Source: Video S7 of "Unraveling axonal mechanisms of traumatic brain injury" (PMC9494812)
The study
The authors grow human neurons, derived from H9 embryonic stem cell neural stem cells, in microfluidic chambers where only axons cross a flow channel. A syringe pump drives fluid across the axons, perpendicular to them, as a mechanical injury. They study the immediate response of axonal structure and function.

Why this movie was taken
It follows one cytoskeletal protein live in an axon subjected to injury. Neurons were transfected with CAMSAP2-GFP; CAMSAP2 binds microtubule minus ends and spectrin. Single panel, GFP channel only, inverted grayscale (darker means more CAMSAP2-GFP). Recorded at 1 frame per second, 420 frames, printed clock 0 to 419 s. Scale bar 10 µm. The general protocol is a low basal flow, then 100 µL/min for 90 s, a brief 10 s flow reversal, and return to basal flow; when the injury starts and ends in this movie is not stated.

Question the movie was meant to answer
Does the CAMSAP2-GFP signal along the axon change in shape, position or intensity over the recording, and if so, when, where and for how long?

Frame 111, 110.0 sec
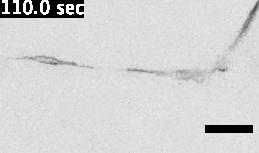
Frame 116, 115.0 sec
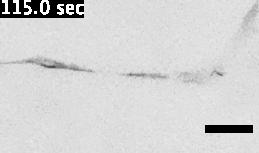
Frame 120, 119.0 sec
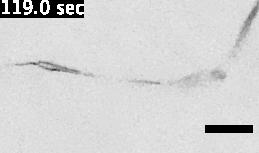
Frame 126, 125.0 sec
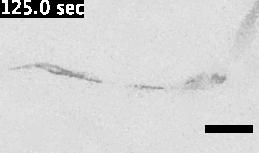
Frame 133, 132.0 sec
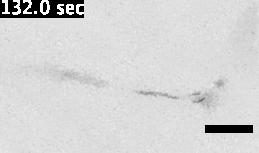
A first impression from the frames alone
Microtubule buckling begins while the axon is still being loaded, not when it recoils. Seen: the bend filament is nearly straight at 53-106 s, hooks at about 111-115 s, becomes a compact cluster at 119-125 s, and is a zigzag by about 138-155 s. The sideways recoil starts only at about 143 s. Established: undulating or buckled microtubules after axon stretch injury are usually explained by failed elastic recovery once the stretch is released. Inference: drag on a bent, partly held axon may compress one short segment while the rest of the span is under tension, so the distortion is made during loading and the recoil only preserves it. Tilt or crossing filaments could imitate the first hook, but the zigzag lasts over a minute and resolves repeatedly.

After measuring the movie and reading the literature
Axon filament folds during the push, then relaxes
In one human axon pushed sideways by fluid, one short internal filament at a sharp bend folded into an S while the axon was still moving away from rest, then mostly straightened as the axon drifted back.

What cannot be tested comes first: there is no flow trace, depth stack or second label, and only one CAMSAP2 movie. Everything below is one filament in one axon.

That filament folds while the axon is still being displaced. The axon moves quickly from about 104 to 132 s, stays near its peak to about 144 s and then drifts back. The filament at the bend is straight before 100 s and S-shaped by 112-115 s. At the middle tracing threshold, 0 of 31 usable frames before 100 s exceed a contour to end-to-end ratio of 1.1, against 9 of 9 at 112-132 s and 29 of 29 at 147-189 s. Two other thresholds agree, with 4 of 31 exceptions before and 1 of 6 during. One straight filament further along stays at or below a median of 1.025. A slight curve is visible at 102-107 s but is weak when measured. Many frames around 118-137 s are too blurred to trace.

Whether flow was still on is inferred. Fig. 2 gives a 420 s protocol with injury from 30 to 120 s, and this movie has the same length; on that schedule the fold began some 8 s before flow ended. But the schedule is not stated for this movie, and the axon in Video S5 made its main move after the nominal end, so displacement does not report flow reliably.

The mechanism is open. The span left of the bend slides about 3 µm toward it, and the filament's left end moves in while its right end hardly moves in x, as expected if it is squeezed. Yet most sliding follows the first S, and the gap to the neighbouring pair follows the fold poorly: it widens at 106-112 s and partly reopens by 138-142 s while the fold is near its greatest. Bending at a turning corner is a serious alternative. Microtubule identity comes from the label, and tension elsewhere was not measured.

The reader's claim that recoil only preserves the fold is not supported. The ratio falls to about 1.18 by 190-252 s and 1.07 after 320 s, close to but above the start.

The core is already published: the source says CAMSAP2 stretches bend during injury and keep the shape, and Fig. S4E marks this bend at 70, 114 and 139 s. What remains is timing against displacement and the large partial reversal, which qualifies 'maintained'. Reviews link stretch undulations to microtubule breaks. A flow trace with fast depth stacks in several bent and straight axons would decide the rest.

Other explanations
1. Flow had already stopped or reversed (about 15-20%). For: in S5 the main deflection, about 135-155 s, comes after the nominal 120 s end, so rising displacement is not a safe proxy for flow; here too displacement continues to 132 s. Against: the S is present at 112 s, before 120 s, if the Fig. 2 schedule applies.
2. Corner bending or rotation without axial compression (about 25%). For: first curvature precedes most of the slide, and deflection correlates best. Against: end-to-end length shortens and more than one turn forms.
3. Tilt of a straight filament (about 7%). For: strong defocus near the peak. Against: a straight line in depth cannot project as an S, seen in sharp frames. A filament already curved in depth is not excluded.
4. Crossing or separate filaments (about 10%). For: about 0.2 µm pixels and a branch at 116-117 s. Against: continuous change from line to S and back toward a line.
5. Active remodelling (about 8%): untested; could explain incomplete straightening.
Rivals 2-5 plus compression describe the shape; rival 1 concerns timing.

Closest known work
Nearest, passages read: PMC9494812 (source): same movie and filament, reports bending during injury and persistence. Left as new: timing against displacement, and the partial reversal, in one filament.
PMC10670443 (passages read): review saying microtubule breaks after stretch produce undulations; differs in stretch loading and in breakage first.
PMC8785443 (passages read): fluid puffing rapidly and reversibly induces varicosities; no live filament folding in the passages read.
PMC5997835 and PMC6087765 (passages read): axon damage models; no buckling during loading in the passages read.
PMC4657045 (abstract opening only): microtubules buckle on a compressed medium, outside axons.
The original Tang-Schomer papers were not returned by search and were not read, so the contrast with failed elastic recovery rests on the reader's statement.

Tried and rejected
Duplicate frames: none. Tracing artefact: the S survives three thresholds and the mid filament stays straight. Onset at 102-107 s as a measured result: withdrawn, visible but weak in the ratio. Far-arm lengthening: withdrawn, not a material mark. Gap shortening as a tight match to folding: came out against. Rising displacement as proof of flow: rejected because S5 deflects after the nominal flow end. Intensity as a tilt test: not used, since display level jumps near 254 s. 'Recoil preserves': not supported. First tracing script failed, rerun in a check.

